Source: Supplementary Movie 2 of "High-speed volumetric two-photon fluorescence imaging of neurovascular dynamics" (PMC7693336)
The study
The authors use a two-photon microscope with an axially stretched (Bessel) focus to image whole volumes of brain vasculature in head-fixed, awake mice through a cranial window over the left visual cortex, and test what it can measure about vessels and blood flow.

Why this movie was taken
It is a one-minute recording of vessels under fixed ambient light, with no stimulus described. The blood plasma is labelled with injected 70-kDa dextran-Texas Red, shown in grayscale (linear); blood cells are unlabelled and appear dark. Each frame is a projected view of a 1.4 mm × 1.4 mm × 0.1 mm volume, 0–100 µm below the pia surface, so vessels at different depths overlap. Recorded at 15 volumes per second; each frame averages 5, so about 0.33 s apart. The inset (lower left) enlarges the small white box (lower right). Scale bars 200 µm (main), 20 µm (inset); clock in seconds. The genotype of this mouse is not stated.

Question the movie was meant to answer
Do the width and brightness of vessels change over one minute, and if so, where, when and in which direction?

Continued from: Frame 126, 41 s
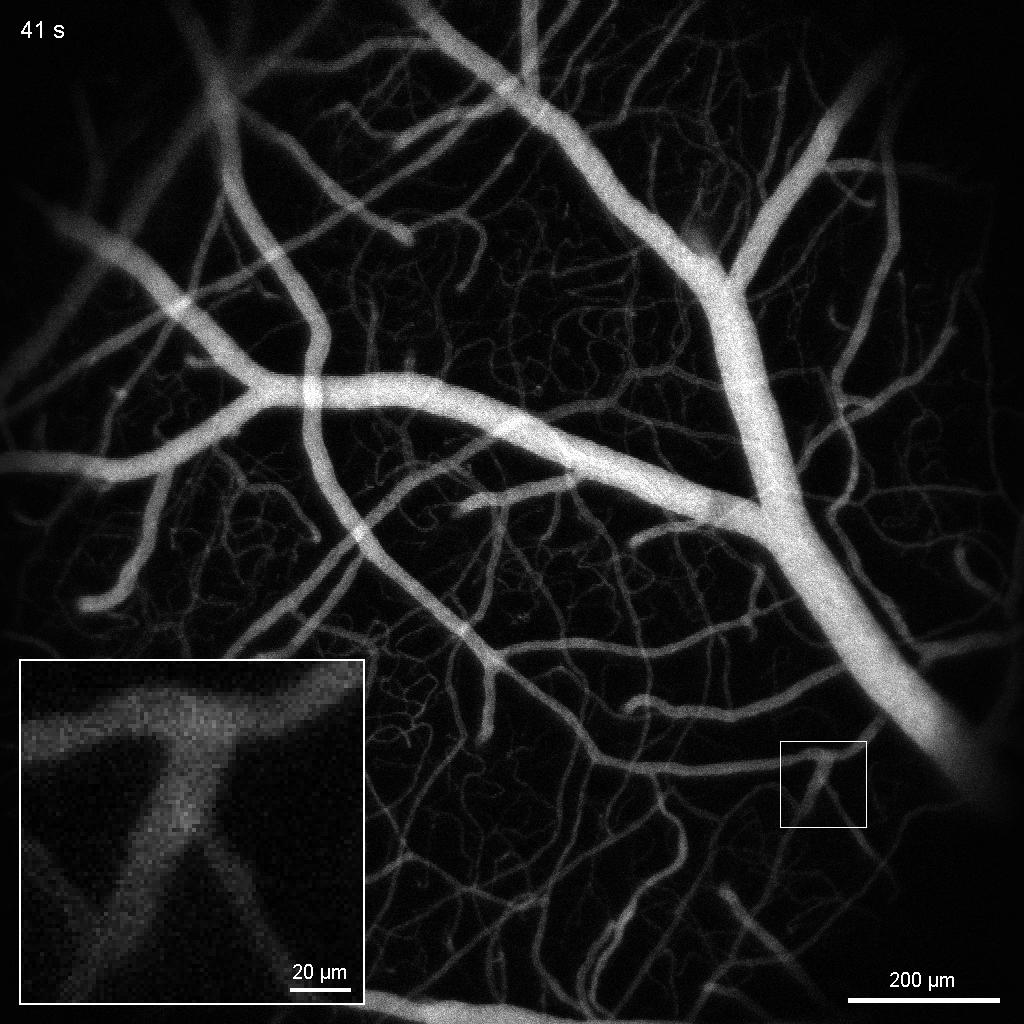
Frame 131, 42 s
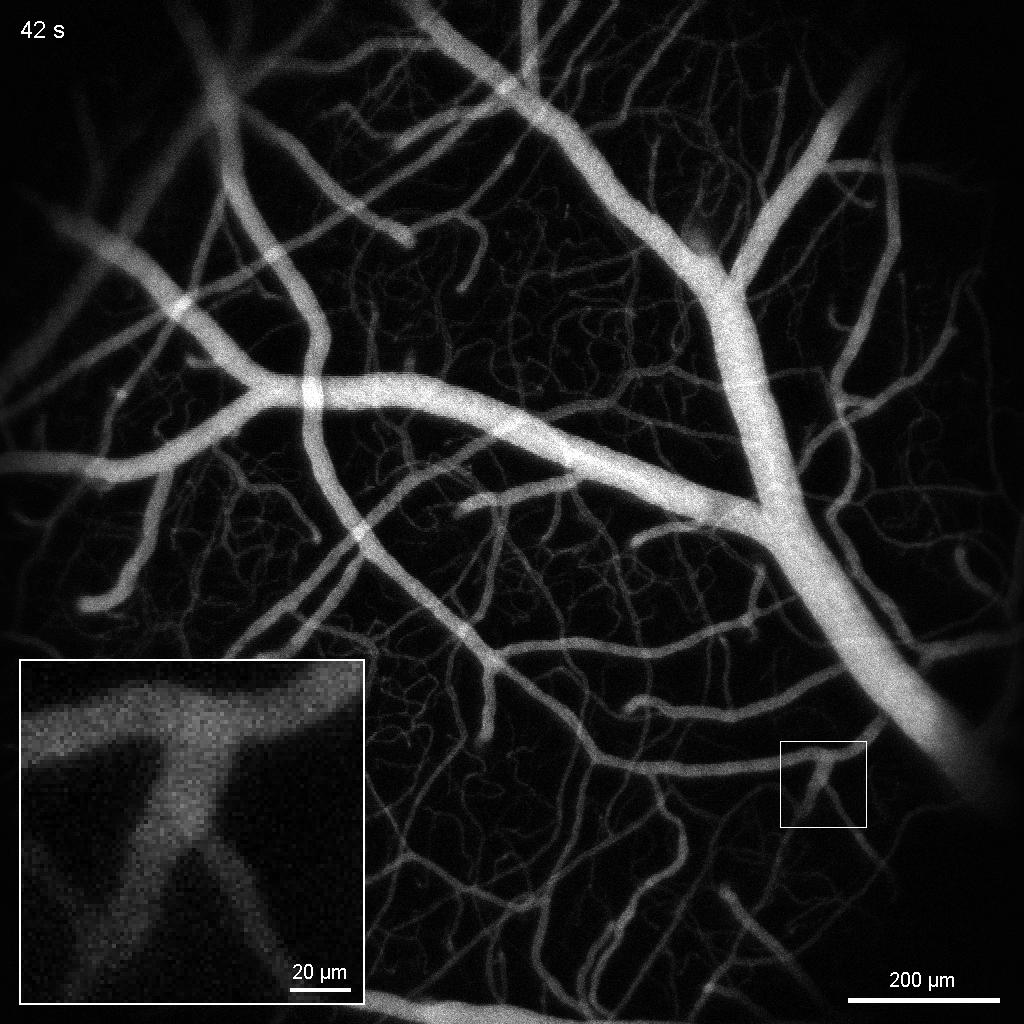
The arterial branches at the boxed junction reach the end of their sixth constriction and begin to relax. The parent vessel is narrowest, about 12 µm, between 41 and 42 s. By 42 s on the clock it is roughly 3 µm wider and holds more labelled plasma, the stem has gained 2 µm and the finer side branch more than 1 µm, while the stouter branch lags with less than 1 µm. The long upstream arteriole, also at its narrowest so far near 19 µm, widens by about 1 µm, and the arteriole beyond the venous trunk by about 1.5 µm. The trunk holds its calibre to about a micrometre.

Smooth-muscle tension is probably easing as calcium falls, so resistance in these branches should start to drop. A low point between 41 and 42 s follows the one near 35 s by about 7 s, so the deepest swing so far has kept the proposed rhythm. Regularly repeated movement or arousal remains possible.

Small differences in who widens first suggest that local wall properties shape a signal the arterioles share.

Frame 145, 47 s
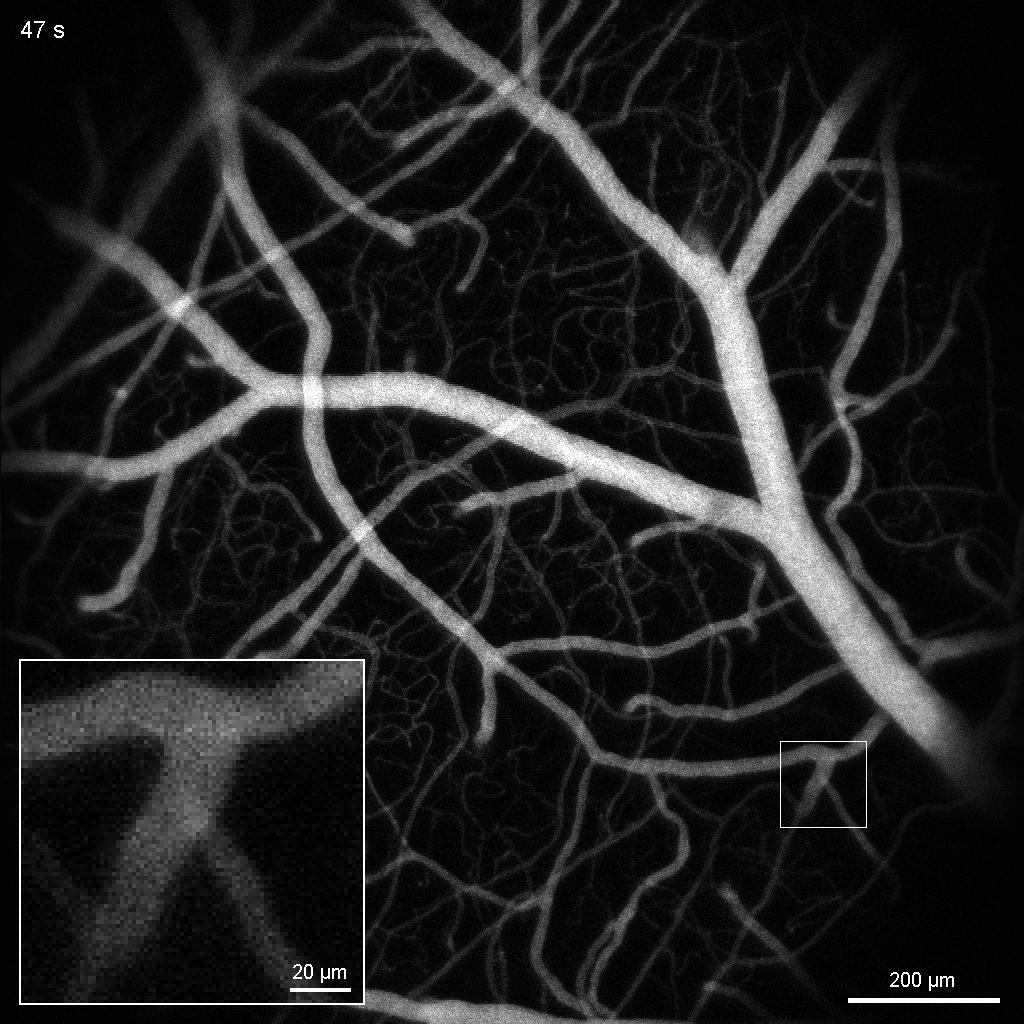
The arterial branches at the boxed junction pass through a whole further cycle and end wider than at 42 s. The parent vessel and its stouter branch fill to about 44 s, slim by 1.5–2.5 µm to a low point between 46 and 47 s, and then widen quickly. By 47 s the parent is over 3 µm wider than at that low, the stouter branch 3 µm, the stem 2.5 µm and the finer side branch about 1 µm. The long upstream arteriole follows with a 2 µm dip and is widening again, and the arteriole beyond the venous trunk does the same with a 3 µm recovery. The venous trunk stays within a micrometre of 60 µm.

Smooth-muscle tension probably rose and fell once more. The low point comes about 5 s after the one between 41 and 42 s, so the rhythm continues at the fast end of the 5–7 s range seen before. The spacing varies, as does the depth, which fits irregular vasomotion, while the strong rebound could also be an arousal- or movement-driven dilation. Capillary clarity does not improve as arterioles widen or narrow, so brain shift explains this poorly.

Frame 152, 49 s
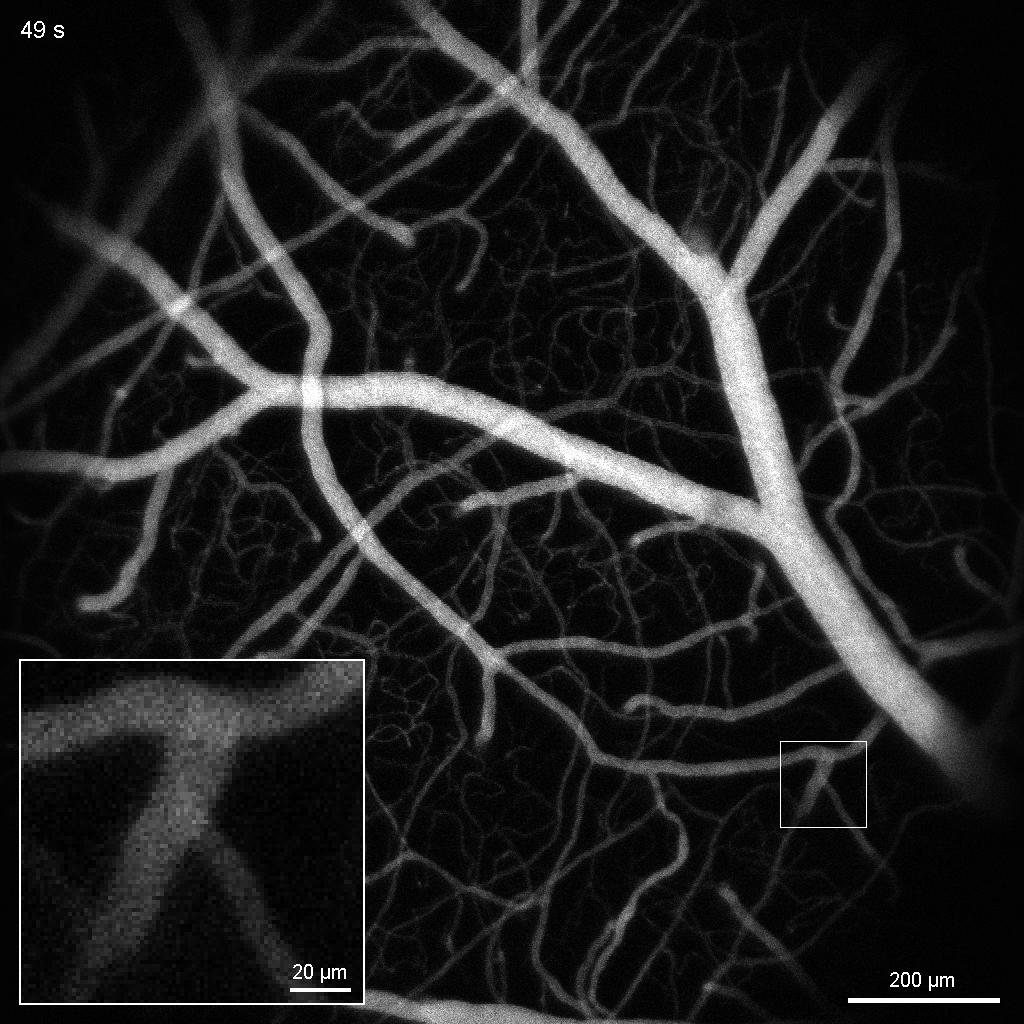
The arterial branches at the boxed junction constrict again, ending the wide phase seen at 47 s. The parent vessel, stem and stouter branch reach about 18, 22 and 20 µm near 48 s, then slim progressively. By 49 s they are roughly 2–4 µm narrower and dimmer as they hold less labelled plasma, and the finer side branch thins by more than 1 µm. The long upstream arteriole slims by more than 2 µm and the arteriole beyond the venous trunk by about 2.5 µm, while the trunk holds its calibre.

Smooth-muscle calcium and tension are probably rising across the visible arterioles, which would raise resistance. This constriction begins about 4 s after the one near 44–45 s, which itself followed the onset near 39 s by about 6 s. Spacings of 4–7 s support a vasomotor rhythm that is irregular rather than clock-like, though recovery from unrecorded arousal or movement fits too.

The capillary bed changes in clarity by about one percent, so the narrowing is real contraction rather than a brain shift.

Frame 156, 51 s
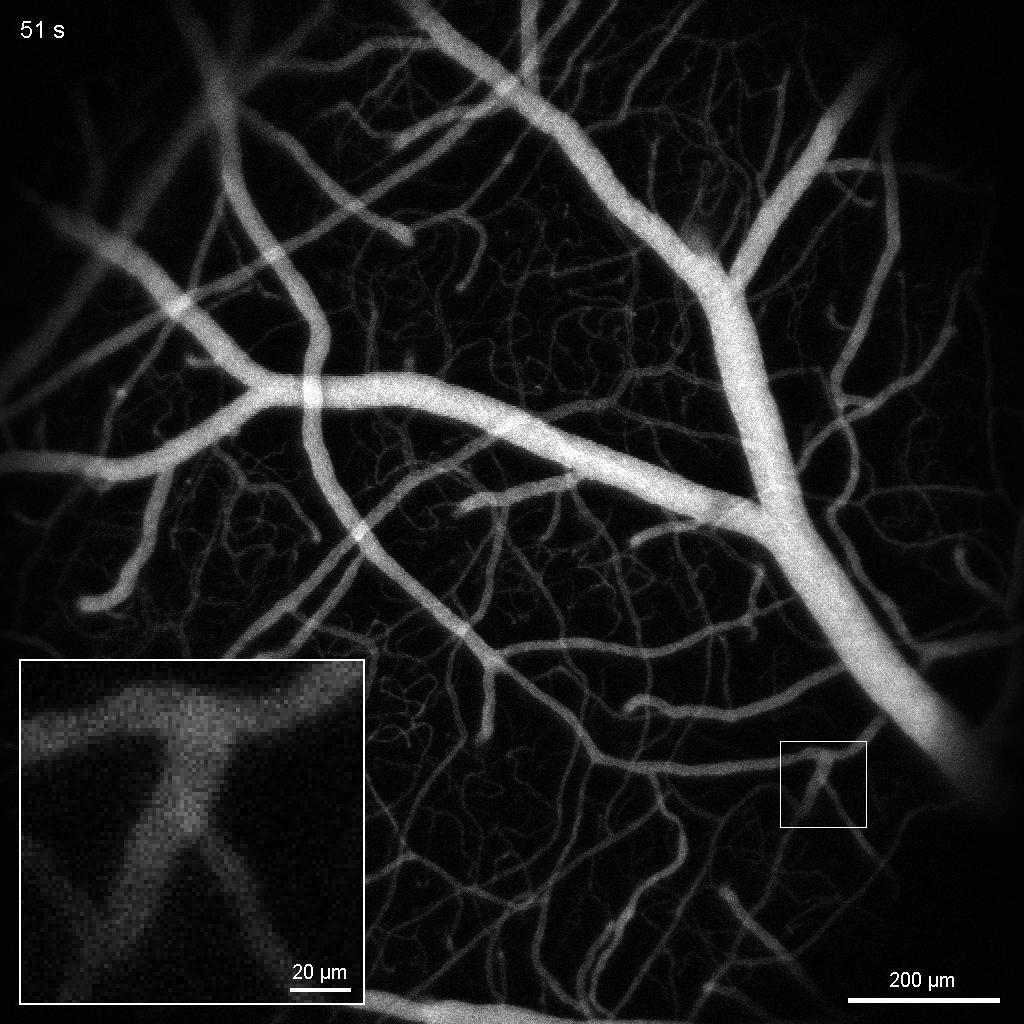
The arterial branches at the boxed junction keep constricting, and the contraction that began near 48 s has not yet reversed. The parent vessel and its stouter branch slim steadily, each by a little over 2 µm since 49 s, and the stem by 1.5 µm; all hold less labelled plasma. The finer side branch changes little. The long upstream arteriole narrows by about 1.5 µm to just over 19 µm and the arteriole beyond the venous trunk by 1 µm, while the trunk holds its calibre.

Smooth-muscle calcium has probably stayed raised, so actomyosin keeps shortening the wall and resistance should still be climbing. About 3 s of continuous narrowing, taking the parent vessel from 18 to about 12 µm, resembles the deep constriction at 39–41 s, and again follows a larger relaxation. Deep constriction after strong relaxation fits irregular vasomotion, or tone returning after unrecorded arousal.

The capillary bed does not become clearer as this happens, so a brain shift need not be invoked for the dimming.

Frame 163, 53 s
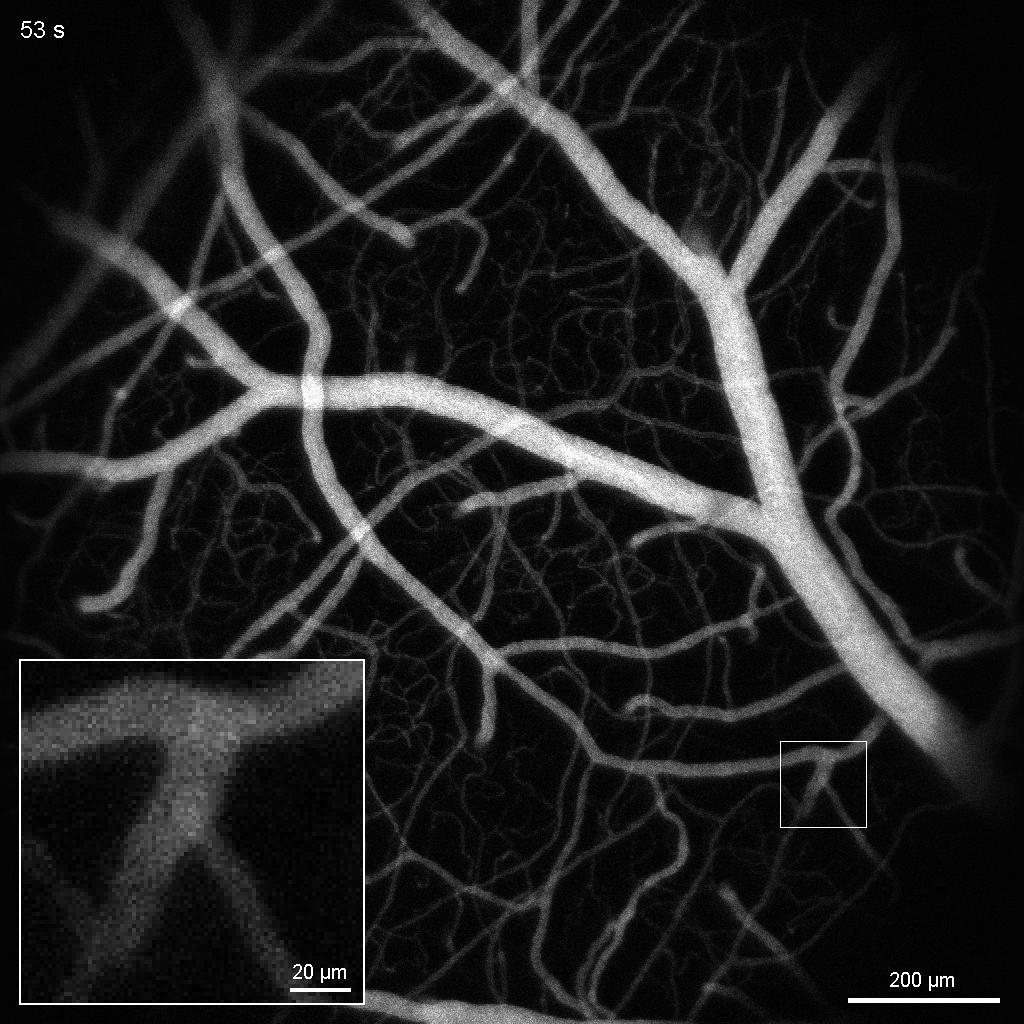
The arterial branches at the boxed junction end their long constriction and relax again. The parent vessel and its stouter branch are slimmest, about 12 and 15 µm, between 51 and 52 s. By 53 s the parent is roughly 4 µm wider, the stem and stouter branch about 2 µm, and the finer side branch nearly 1 µm, all holding more labelled plasma. The long upstream arteriole and the arteriole beyond the venous trunk each widen by about 2 µm, while the trunk holds its calibre.

Smooth-muscle calcium is probably falling, so actomyosin tension eases, pressure stretches the wall and resistance should drop across the visible arterial supply. The last three low points, near 41–42, 46–47 and 51–52 s, are about 5 s apart. Together with the earlier ones they give cycles of 5–7 s with uneven depth, which fits vasomotion at roughly 0.15–0.2 Hz, although repeated arousal or movement remains possible.

Capillaries change in no consistent direction, so a brain shift poorly explains this widening.

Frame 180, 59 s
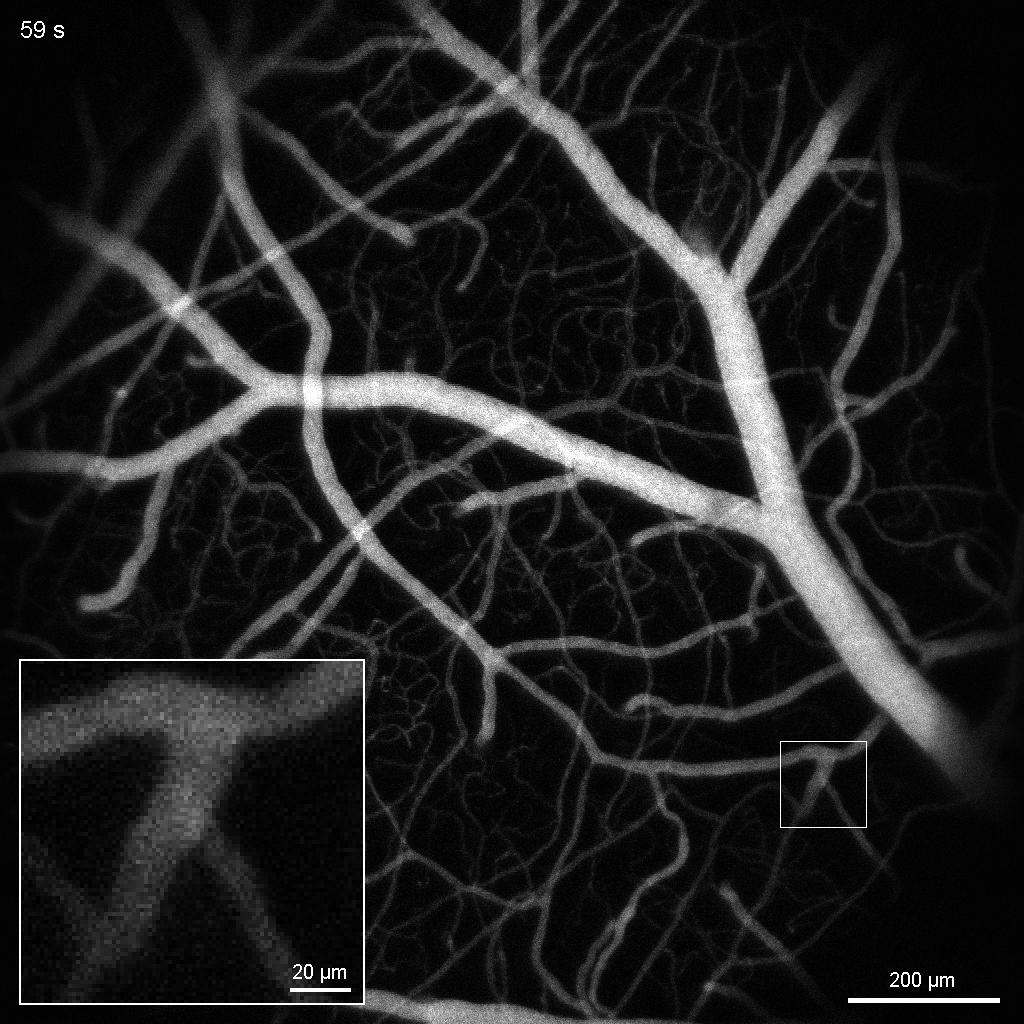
The arterial branches at the boxed junction widen a little more, hold a long relaxed plateau from about 54 to 56 s, and then constrict partly. On the plateau the parent vessel is about 17 µm, the stem 21 µm and the stouter branch nearly 19 µm. From about 56 s they slim by roughly 2 µm by 57–58 s. The parent then regains nearly 1 µm, so the junction ends at an intermediate calibre. The finer side branch loses about 1 µm. The long upstream arteriole keeps narrowing to the end, by almost 3 µm, and the arteriole beyond the venous trunk loses about 2 µm; the trunk keeps its calibre.

Smooth-muscle calcium has probably risen again, raising resistance. This onset comes about 8 s after the one near 48 s, so the rhythm stretches as well as shortens. Over the minute, eight clear low points about 5–7 s apart show repeated, reversible swings shared by arterioles across the field, with almost no venous change. Plasma signal rises roughly with the square of width, as it should when a round lumen fills. Irregular vasomotion paced by a common or conducted signal is the likeliest cause, but unrecorded movement or arousal could supply that signal.

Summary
Pial arterioles feed the superficial cortex, capillaries exchange oxygen and nutrients, and venules drain into surface veins. Smooth muscle sets arteriolar resistance. Here, without a described stimulus, the visible arterioles narrow and widen together: the boxed junction, its long upstream arteriole, their side branches, and a second arteriole beyond the venous trunk, all within about a third of a second of each other on average. Low points come near 11, 18, 24, 29, 35, 41–42, 46–47 and 51–52 s, and wide phases near 7–8, 14, 21, 27, 32, 38, 44, 48 and 54–56 s. Most swings are 1–3 µm; the largest, from 38 to 41 s, takes the junction's parent vessel from about 19 to 12 µm and the upstream arteriole from 24 to 19 µm. The venous trunk stays within about 1 µm of 60 µm.

Smooth-muscle calcium and actomyosin tension probably rose and fell, changing resistance. The cycle averages about 6 s (near 0.17 Hz) with uneven spacing and depth. That lies inside the 0.05–0.25 Hz vasomotion band of awake mice, where several vessels can join in and veins take least part (PMC12361817). Unison on both sides of the vein suggests a shared input or fast conduction along the walls. Movement or arousal, not recorded here, could supply it: in this study's longer recording, vessel calibre is described as following pupil size. Neither calcium nor flow was measured.

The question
Yes. Width and brightness change in arterioles throughout the field, in both directions and repeatedly, with larger swings after about 37 s. Veins show no comparable change in the same frames, sideways tissue movement is under a micrometre, and capillary clarity varies by only a few percent, so a brain shift or general signal change is not the cause. Plasma signal across each arteriole rises roughly with the square of its width, so brightness and width report the same filling of the lumen. There is no lasting trend: the junction ends near its average calibre.

Widths are taken at half height, so absolute values depend on blur, but changes of 1 µm are well above the frame-to-frame scatter of about 0.2 µm. What drives the rhythm remains unanswered.

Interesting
First, the boxed junction's horizontal vessel continues toward the venous trunk, beyond which another arteriole lies in line with it and pulses in step. The two may join beneath the vein as a collateral, an arteriole-to-arteriole bridge between neighbouring trees (PMC8980479), so the junction could receive blood from either side. Low to moderate confidence, since separate arterioles under one drive would also pulse together; imaging flow direction through a depth stack would test it.

Second, a dark patch sits where the left tributary enters the venous trunk, about a quarter dimmer than the vein around it and constant to within a few percent for the whole minute. Its constancy favours shadowing by a fixed structure above the vein over a shifting cell-rich stream; in this study's structural recording an arteriole crossing above a vein casts such a dark band in single-depth images. Moderate confidence; a depth stack starting above the pia would show what lies over it.

Third, diffuse signal persists beside the upper venous confluence. An ascending venule or dural vessel lying partly out of focus is likelier than leak, since it neither spreads nor brightens. Moderate confidence that it is stable, low on identity; a depth stack and longer recording with a second, larger tracer would help.

